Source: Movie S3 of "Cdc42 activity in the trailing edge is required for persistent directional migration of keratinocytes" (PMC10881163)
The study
The authors use TIRF microscopy and fluorescent activity sensors to follow Rho GTPases (Rac1, Cdc42, Rho) in migrating cells in culture, and ask how these signals relate to the way different cell types move.

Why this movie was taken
It compares one sensor across cell types. Four panels side by side, labelled left to right: NHEK (normal human epidermal keratinocytes), MEF (mouse embryonic fibroblasts), NIH3T3 (mouse fibroblast line) and A431 (human epidermoid carcinoma line derived from keratinocytes). All express mCherry-WASP-GBD, a translocation sensor that binds active endogenous Cdc42; a brighter local TIRF signal reports more active Cdc42 near the cell base. Intensity is false-coloured, from dark blue/purple (low) to yellow/white (high). Cells are on fibronectin-coated glass; for migration experiments NHEKs were stimulated with EGF for 1 h before imaging. No knockdown or drug is mentioned for this movie. 3 frames per min (20 s apart), printed clock 00:00 to 16:00 min:sec. Scale bars 10 µm, one per panel.

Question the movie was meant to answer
Where in each cell is the Cdc42 sensor signal highest as the cell moves and changes shape, and does this differ between cell types?

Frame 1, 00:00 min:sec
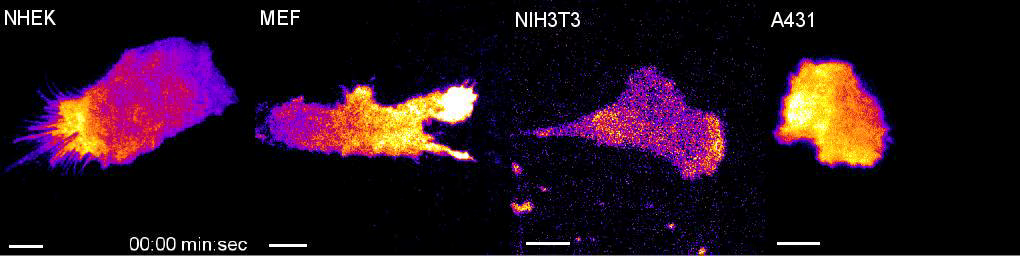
Four cultured cell types sit on fibronectin, each expressing mCherry-WASP-GBD, a fragment that binds Cdc42 only in its GTP-loaded form. Activators (GEFs) load Cdc42 at the membrane, where it can drive actin assembly through N-WASP and Arp2/3 or formins, and GAPs switch it off. In fibroblasts, active Cdc42 is classically placed at the leading edge; the movie tests whether keratinocytes follow that rule.

The cells are already polarised, though one frame cannot prove direction of travel. The NHEK has its strongest sensor signal at a narrow end bearing long, thin fibres, while its broad, smooth-edged opposite end is low. If those are retraction fibres left on the matrix, active Cdc42 is concentrated at the rear; if they are filopodia, that end could be the front. The MEF concentrates signal in two projections at one end, and the NIH3T3 has a band along its broad margin opposite a thin tail, which fits a front, with a second patch near the tail base. The compact A431 is high on one side and lower toward the margin in the close-up, where a small, weak projection extends.

Closer membrane contact or thickness can also raise TIRF signal, and expression differs, so patterns within each cell are more trustworthy than brightness between cells.

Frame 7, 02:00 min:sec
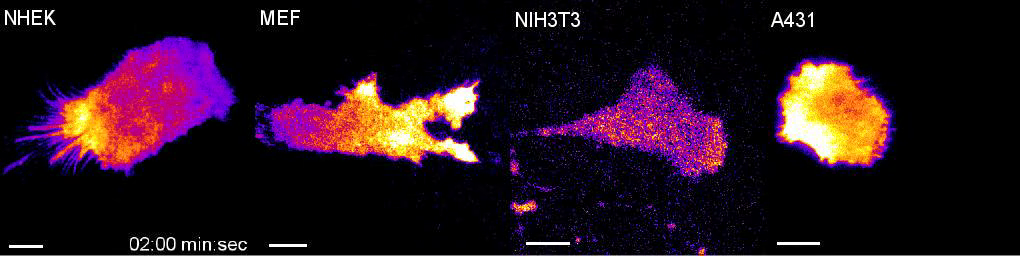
The MEF and A431 build new membrane contact where active Cdc42 is high, while the NHEK keeps its polarity almost unchanged. The MEF's thin lower projection swells sideways into a broad, sensor-rich lobe, mostly within the first minute, without its tip clearly advancing. Its upper lobe stays bright but reshapes and puts out a small side projection. Branched actin assembly, by Cdc42 through N-WASP–Arp2/3 or by Rac1 through WAVE, probably drives this widening; this sensor cannot separate them.

The A431 fills in its concave margin within the first minute, and its signal there rises over the same steps. This suggests Cdc42 activity builds up along with the new contact at this site, although flatter adhesion could add to the brightness.

The NIH3T3 keeps both its band at the broad margin and its patch near the tail base, though both look weaker and more diffuse at 02:00. The NHEK's fibre-bearing end stays highest and already draws in by about 2 µm while the fibre tips stay put. That is a first hint that it is the rear, though the displacement is still small.

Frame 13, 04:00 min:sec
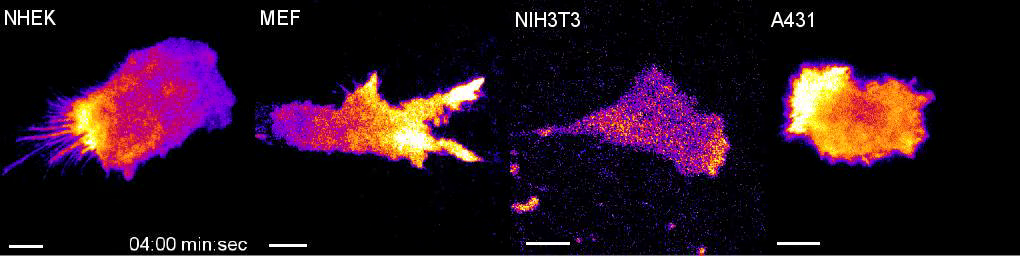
The A431 cell now advances away from its active Cdc42, so the link between Cdc42 activity and new contact seen at its concave margin does not hold for this larger protrusion. A small point on the low-sensor side pushes out by about 02:40, then widens by 03:40 into a ragged sheet, nearly 10 µm beyond the old margin. The strongest signal withdraws into the opposite end, whose edge pulls in slightly. The new sheet stays only intermediate, so local Cdc42 activation probably isn't its main driver; Rac1 through WAVE–Arp2/3 is a plausible alternative, not tested here.

The NHEK shows a similar polarity: its sensor-rich edge draws in by another 1–2 µm while fibre tips stay put, exposing more fibre. That favours retraction fibres and a Cdc42-rich rear, although the broad end has hardly advanced.

The fibroblasts differ. The MEF's two projections narrow as the cleft between them opens, yet remain sensor-rich along with their shared base, and the NIH3T3 keeps its band at the broad margin with little advance.

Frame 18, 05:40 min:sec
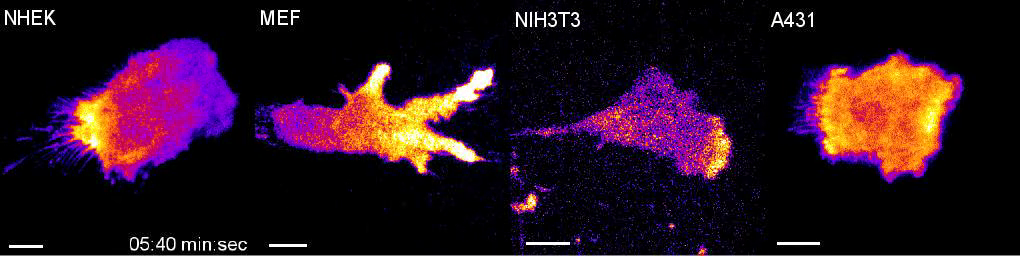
The A431 cell now moves as a whole, and its Cdc42 activity is redistributed. The formerly sensor-rich end pulls in by several µm, mostly after 04:40, leaving fine fibres on the matrix that mark it as the rear. Its signal falls as it retracts, lasting longest in one corner. Meanwhile the opposite margin advances by a similar distance and the cell also broadens, so its basal area grows by about a fifth. A patch near its corner brightens at 04:40, and a broader band forms just behind the edge by 05:20, when much of that advance has already happened. My rear-only reading of this cell was therefore too simple: Cdc42 may reinforce or stabilise a front started by other regulators, though tighter contact could contribute.

The fibroblasts keep the front-type pattern. The MEF's side projection grows into a sensor-rich finger, and its front lobes lengthen or thicken, while the NIH3T3's marginal band intensifies with slight advance.

The NHEK's sensor-rich end draws in by another 2 µm as the membrane between its fibres withdraws, leaving thinner, broken fibres. Its broad end barely moves, but its lower flank spreads by about 2 µm with lower sensor. Both again favour a Cdc42-rich rear.

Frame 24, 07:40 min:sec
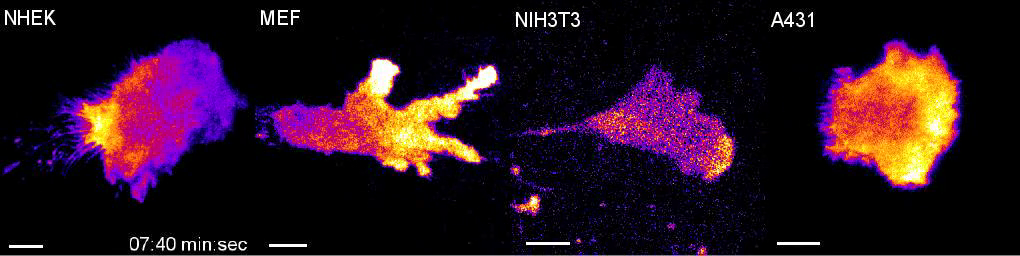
The A431 cell now switches its Cdc42 polarity to a front-type pattern. The sensor builds into a crescent behind the leading margin, abruptly at about 06:40, while the rear draws in and loses its remaining signal. The upper arm of the crescent then fades partly, and activity concentrates toward the lower front corner, where the margin fills out by a few µm. Such quick shifts suggest local GEF/GAP cycling, though tighter contact could contribute. The main edge hardly advances, so high Cdc42 doesn't simply set protrusion speed.

The NHEK shows the opposite arrangement more convincingly: its sensor-rich end retracts about 3 µm, leaving longer fibres and fragments on the matrix, while the low-sensor broad end advances by 1 µm or less. A narrow spur from that end and a projection from the lower flank also grow with little sensor, so these extensions probably depend more on other regulators, such as Rac1.

In the MEF, the side finger and the lower front lobe first thicken and brighten together. The lobe peaks at about 07:00 and dims sharply by 07:40, while the finger stays intensely active. Their shared rise argues against simple competition between projections and fits separate local control of each. The NIH3T3 keeps its front band with slight advance.

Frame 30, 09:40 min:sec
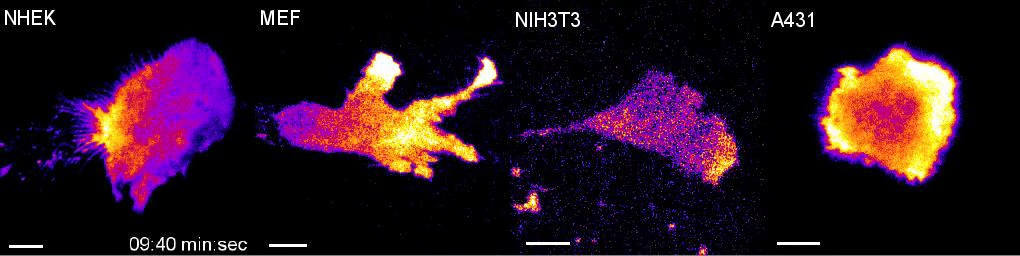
The A431 cell loses its front-only Cdc42 polarity and activates Cdc42 around most of its periphery. The front crescent intensifies first, by 08:20, spreading along the whole leading side. From about 08:40 the former rear also lights up in patches, which join into a rim by 09:40 as the centre falls. Overall displacement is minimal, and the old rear stops retracting and fills out slightly. This fits renewed spreading, perhaps with local GEFs activating Cdc42 at several margins, though tighter peripheral contact could also raise the signal.

The NHEK keeps its Cdc42-rich rear, which narrows and draws in by 2–3 µm, exposing fibres along its upper flank. Its low-sensor front barely advances and its narrow spur is withdrawn, while the lower projection lengthens with little sensor.

The MEF's side finger goes on widening, and both it and the long upper lobe keep intensely active tips, although the lobe's shaft thins. Two short sprouts beside the lower lobe also form bright tips from about 08:00, so several projections are active at once. Its low-sensor rear pulls in slightly, leaving remnants. The NIH3T3's front band broadens with only slight advance.

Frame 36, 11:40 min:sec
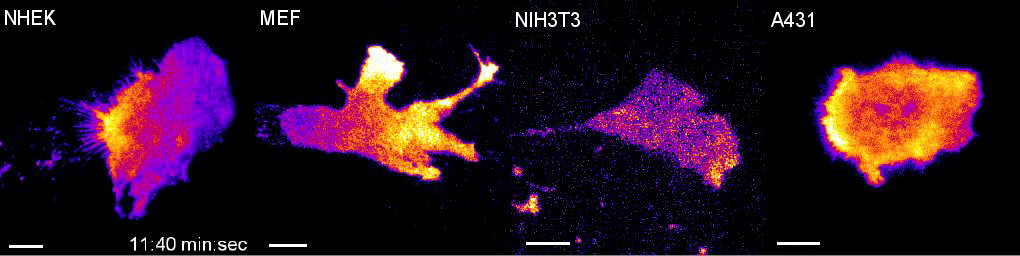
The A431 cell resumes advancing as Cdc42 activity at its front falls. The intense front crescent fades sharply by 10:00, and the leading margin then advances about 4–5 µm by 11:40, forming a squarer front with intermediate-to-low sensor. A patch behind the lower front flares at 11:00 but dims within 20–40 s. The rear rim remains highest without clearly retracting, so this looks more like one-sided spreading than whole-cell translocation; a small lobe also sprouts from the lower flank near the rear from 11:20. As in the earlier advance, peak Cdc42 isn't needed during protrusion. Rac1 could drive it, with GAPs lowering Cdc42, though thinner contact might also dim the front.

The NHEK keeps its Cdc42-rich rear; its upper flank draws in and brightens, while the low-sensor front barely moves.

The MEF's side finger keeps growing and stays intensely active. The long upper lobe shrinks to a small, still bright tip on a narrow shaft and extends thin, low-sensor spikes from it, which suggests partial collapse despite persistent Cdc42. The NIH3T3's front band fades, lasting best at its lower corner, with little movement.

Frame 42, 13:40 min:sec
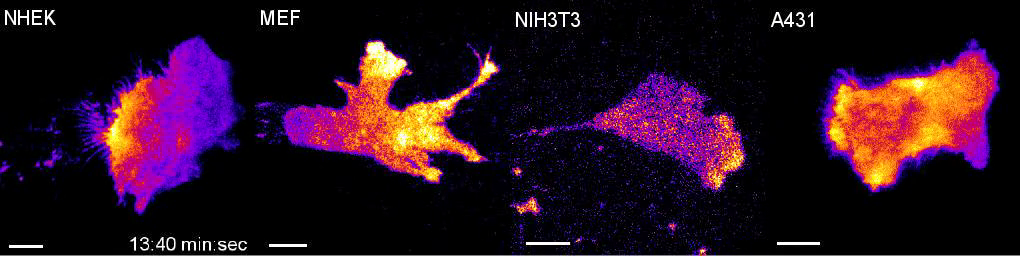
The A431 cell keeps advancing through another burst of Cdc42 behind its front, then stops as the burst fades. Activity flares behind the upper front at 12:00, then peaks behind the lower front by 12:40, about 5 µm inside the margin, and largely fades by 13:20. Whether this is one travelling wave or two separate bursts is unclear. The margin continues forward at roughly 2–3 µm/min, little changed by the burst, and halts at about 13:00. The front corners then fan out sideways with low-to-intermediate sensor, the old rear rim dims with little retraction, and the lower flank lobe widens with intermediate sensor. Because the main advance began before the burst, the burst cannot have started it; Rac1 probably extends this low-sensor edge, and a transient change in basal contact could brighten the interior.

The NHEK pulls in its forked lower projection, and its sensor-rich rear retracts about 3 µm, while the low-sensor front advances by 1 µm or less apart from a faint spur at one corner, again supporting a Cdc42-rich rear.

The MEF's side finger stays sensor-rich but dims patchily, and a small spur grows from its flank. The NIH3T3 regains a stronger, wider front band from about 13:00 with only slight advance, so its earlier weakening was temporary.

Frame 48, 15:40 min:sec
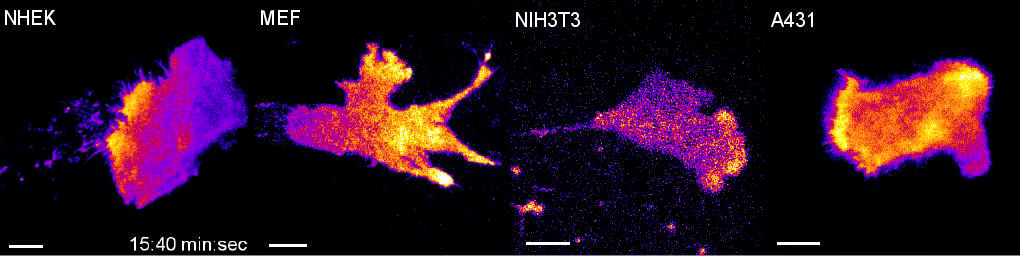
The A431 cell carries active Cdc42 from behind its front to the upper front corner, and that corner pulls in. Signal spreads from the interior patch by 14:20, forms a band along the leading margin by 14:40 and concentrates in the corner from 15:00. The shift looks like a travelling front, perhaps from local GEF activation followed by GAP shut-off. The corner's upper margin reaches its furthest extent at about 14:00, then retracts roughly 3 µm by 15:40, whereas the low-sensor lower projection extends slightly. The lower flank lobe near the rear also flares at 14:00–14:40, then dims and withdraws. In this cell, high Cdc42 can therefore accompany or precede retraction, although changing basal contact could contribute. In fibroblasts, Cdc42 also stays active through edge stalling and retraction, perhaps through MRCK (PMC4766498).

The NHEK retracts its Cdc42-rich rear by about 2 µm, where fibres shorten into remnants, while a faint low-sensor sheet spreads up to 4 µm at one front corner and the rest of the front advances 1–2 µm.

In the MEF, the side finger and upper lobe both dim, while a lower lobe lengthens and its tip brightens sharply from 15:20. A neighbouring spike also extends. The NIH3T3 keeps its Cdc42-rich front, which bulges slightly forward.

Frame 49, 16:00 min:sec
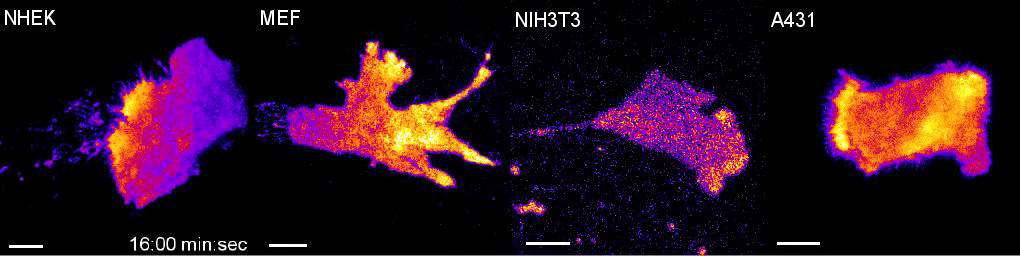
The A431 cell rekindles Cdc42 activity behind its front in a single 20 s step. The interior patch brightens and widens into a diagonal band that nearly joins the upper front corner, where the peak eases slightly. Activity therefore does not stay confined to the corner. Recurrent local GEF activation is plausible, though basal contact could contribute. Meanwhile the upper front corner draws in by about another 1 µm, leaving a faint strip of membrane outside the new margin, so retraction continues where the signal was recently highest, while the middle of the leading edge moves out slightly.

The MEF's lower-lobe tip quickly loses its flare while the neighbouring spike brightens, so activity is still changing among its front projections. The NHEK and NIH3T3 barely change, the former still high along its fibre-bearing rear, the latter along its broad front.

Over 16 min, these examples show a stable Cdc42-rich rear in the NHEK, front-biased activity in both fibroblasts, and changing polarity in the A431. One cell per type cannot establish how general this is, or whether Cdc42 causes either protrusion or retraction.

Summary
Local activators and inactivators set where Cdc42 is active on the basal membrane, and each cell arranges that activity differently. The NHEK keeps active Cdc42 at its fibre-bearing end throughout. That end retracts 15–18 µm by 16:00 at a steady pace of about 1 µm/min, leaving fibres and remnants that mark it as the rear. The broad low-sensor end advances only 1–4 µm, except for late faint spreading at one corner, while the lower flank spreads about 7–13 µm, so the cell reshapes and turns as it moves. The MEF concentrates activity in its front projections. A side finger grows from 04:00 to about 13:00, the long upper lobe thins from about 07:40, and most front projections dim late, although one lower lobe and a spike flare, while its low-sensor rear pulls in. The NIH3T3 keeps a fluctuating front band, advances about 5 µm and retains a thinning tail. The A431 starts with activity on the trailing side, pushes out a less active front by 04:00, builds a front crescent by 07:40 and a near-complete rim by 09:40. It then advances 7–9 µm from 10:00 to 13:00 as the crescent fades, at a pace little changed by an interior burst, while its basal area ends well above its starting value. From 14:00 its Cdc42-bright front corner and flank lobe pull in. High Cdc42 therefore does not simply predict protrusion; Rac1 probably contributes, but was not imaged here. In a companion recording, another keratinocyte shows a Rac sensor strongest along its protruding front.

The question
Partly answered. In the NHEK the sensor is highest at the rear, shown by 00:00, 09:40 and 16:00 as fibres and remnants accumulate behind it. In both fibroblasts it is generally highest toward the front: in MEF projections and their shared base, and in the NIH3T3 marginal band (04:00, 13:40), although the NIH3T3 also keeps a weaker patch near its tail. The A431 has no fixed site: trailing side at 04:00, most of the periphery at 09:40, then rear rim, interior and front corner (13:40–16:00). The cells shown clearly differ, but one cell per type cannot establish a cell-type rule. Without a membrane reference, closer basal contact could contribute. For keratinocytes, companion recordings ease that doubt: a control cell has a strong rear band that is missing in one Cdc42-depleted cell and much weaker in another.

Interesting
First, the NHEK's Cdc42-rich zone widens from a narrow tip into a rear band as the cell shortens. Cdc42 might promote rear contraction, for example through MRCK and myosin II, or simply follow membrane gathered there. A companion recording shows MRCKβ enriched in the same rear band, which supports but does not prove the first idea. I am confident of the pattern, not the cause. Locally inhibiting Cdc42 at the rear by optogenetics, with MRCK inhibition as a comparison and a membrane marker, would test this.

Second, the A431 shows recurrent bursts behind its front (11:00, 12:00–12:40, 14:20, 16:00), some appearing within one or two frames, and late in the movie bright regions retract. This may be an excitable GEF–GAP circuit; moderate confidence, since contact could fluctuate. In fibroblasts, Cdc42 stays active through both protrusion and retraction (PMC4766498), so its effect may depend on which effector it engages. Faster imaging with a GTPase-binding-dead control and GEF or GAP depletion would help.

Third, MEF projections gain and lose activity at different times but show no consistent trade-off: the side finger and lower lobe brighten together up to 07:00, and the finger and upper lobe dim together late. Separate local control is therefore at least as likely as competition for a shared activator. Confidence is low. Photoactivating Cdc42 in one projection should dim and shrink the others only if they compete.

